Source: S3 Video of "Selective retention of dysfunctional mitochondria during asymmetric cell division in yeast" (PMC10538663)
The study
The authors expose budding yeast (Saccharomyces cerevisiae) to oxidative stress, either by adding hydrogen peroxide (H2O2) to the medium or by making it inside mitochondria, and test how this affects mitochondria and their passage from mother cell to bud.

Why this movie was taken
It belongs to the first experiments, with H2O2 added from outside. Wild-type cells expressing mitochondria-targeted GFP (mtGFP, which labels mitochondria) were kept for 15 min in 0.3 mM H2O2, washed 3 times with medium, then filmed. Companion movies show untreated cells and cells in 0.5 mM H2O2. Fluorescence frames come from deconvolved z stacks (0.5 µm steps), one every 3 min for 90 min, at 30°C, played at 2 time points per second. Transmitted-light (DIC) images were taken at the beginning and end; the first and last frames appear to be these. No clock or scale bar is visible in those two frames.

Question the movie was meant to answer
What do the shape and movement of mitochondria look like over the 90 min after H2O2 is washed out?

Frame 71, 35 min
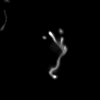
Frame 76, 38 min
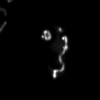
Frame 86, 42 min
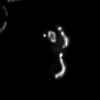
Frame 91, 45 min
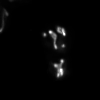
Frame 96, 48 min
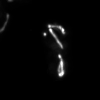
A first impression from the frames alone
A mitochondrial remnant holds one fixed site for over 30 min, and the network later attaches there and keeps a corner at that place. Seen: when the arc breaks (27 min) a small body is left near its former end. It barely moves from about 36 to 63 min while nearby tubules swing, loop and extend. A tubule touches it at 66 min, it appears linked by 69 min, and from 72 to about 87 min the mother's network bends or ends near the same site. Known: Num1 and Mfb1 tether yeast mitochondria to the mother cortex. Inference: the body may mark a stable cortical anchor that keeps a mitochondrial seed in the mother and later captures the main network. This fits tethering better than a free damaged fragment, though it could be both. The notes treat mainly its isolation, not its lasting position after fusion.

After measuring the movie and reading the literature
One mother-cell spot holds mitochondria for 90 minutes
In the one yeast cell filmed while recovering from peroxide, a spot beside the mother's cell wall had mitochondria on or next to it at 30 or 31 of 31 time points over 90 minutes, while the rest of the network broke, moved and rebuilt; a known kind of anchor could do this, but none was imaged.

What is missing comes first: nothing in this movie labels an anchor, no mutant was filmed, depth is lost, and there is one recovery cell. The tether itself is therefore untested.

After peroxide is washed out, this cell's mitochondria go from granules to a network. The first reader noticed a small body left on the mother's side when an arc swings away, and proposed that it marks a cortical anchor that later captures the network.

The body is real. It appears alone at 27 min where the arc had ended, touches a ring at 30-33 min, and is isolated at all ten time points from 36 to 63 min. A tubule reaches it at 66 min and it seems to join the network by about 72 min.

Stillness on the screen was not a fair test, because the whole cell moved about 15 px between the transmitted-light images. I estimated sideways drift from bud, neck and vacuole, leaving the body out, and assumed the upward drift. The site then coincides with a granule present at 0 min, and mitochondrial signal lies within 2 px of it at 31 of 31 time points in five of seven drift fits and 30 of 31 in the other two. At most 2.2% of visited mother pixels do as well. The claim is thus older than the reader's: the site was in use before the arc broke.

Several measurements limit it. Single drift markers disagree, giving the body net sideways motion between -2.1 and +1.5 px, so 'fixed' means within about 2 px. The late corner wanders over about a dozen rows. In the 0.5 mM movie most fragments are as still without any need for a tether. The untreated control also has about three mother patches occupied at 30 of 30 time points over 30 min, so lasting occupancy is not peculiar to recovery; two other movies could not be registered well enough to tell.

What favours a tether is that one place near the wall keeps mitochondrion as granule, arc end, isolated body and network corner. Its flank position suits Num1 clusters better than the mother-tip anchor Mfb1, by inference. Passive damage or cortical geometry together remain nearly as plausible.

The paper uses this movie only for reversibility; Fig 1, Fig 3, S1 Fig, S2 Table and the text read plot no such site. Stable Num1 clusters at the mother cortex are established, as is mother-tip anchorage. What is left as new is one example of the sequence after peroxide. Filming Num1 with mtGFP through this treatment, in several cells and in num1 mutants, would settle it.

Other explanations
1. Passive damaged fragment without motor, no tether (about 25%). For: the paper reports that stressed mitochondria become immobile and, with matrix ROS, shed Myo2 and do not fuse; S2 fragments have median steps of 0.3-0.8 px per min in most of the ten longest tracks, for 23-27 points. Against: the site is occupied before and after isolation, and the body appears to rejoin at 66-72 min; touching in projection cannot prove this.
2. Geometry: mitochondria line the cortex around the vacuole and must bend there (about 15%). For: the late corner spans about a dozen rows; S1 also has permanently occupied cortical patches. Against: only 0.3-2.2% of visited mother pixels match the site; geometry does not explain an isolated body staying still.
3. Drift or projection artefact (about 5%). For: y drift assumed, z lost, DIC-to-fluorescence offset unknown, single markers disagree on net motion by about 3 px. Against: occupancy is 30-31 of 31 under all seven fits.

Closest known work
Nearest: PMC11883241 (opened): MECA (Num1/Mdm36/Scs2) forms three to five stable cortical clusters that anchor mitochondria and are needed for mother retention; cites Kraft and Lackner 2017, which I could not open (PMC5626545 tried). Same: fixed cortical holding site. Differs: anchor labelled, unstressed cells. Left as new: only the sequence in one cell after peroxide (fragment held, isolated, apparently rejoined at the same site).
PMC4742906 (opened): Mfb1 anchors mitochondria at the mother tip; spring-back; small tip fragments in mfb1 mutants, lost without num1. Same: anchored piece in the mother. Differs: tip, not flank; no peroxide recovery.
PMC5766657 (opened): review of Num1, Mfb1 and Mmr1 tethers; Num1 foci across the maternal cortex.
PMC10538663 (source, opened): immobility and reversibility, no site.
PMC13470552 (not opened, abstract opening only): peroxide fragments yeast mitochondria.

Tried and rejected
Lab-frame stillness as evidence: rejected, the cell drifts about 15 px. A drift curve resembling the left mitochondrial edge: circular, replaced by neck, bud and vacuole, then each marker alone. Low mobility as proof of tethering: rejected (S2). Continuous isolation 27-63 min: rejected (ring contact at 30-33 min). Frame-to-frame overlap (0.60 site, 0.45 rest; site lower in 1 of 9 steps): too variable. Exact coincidence of the late corner: only approximate. Constant occupancy as special to recovery: rejected, present in control S1. Same test in S4 and S5: poor registration, not used. Literature searches for primary Num1 papers and peroxide recovery gave nothing closer.

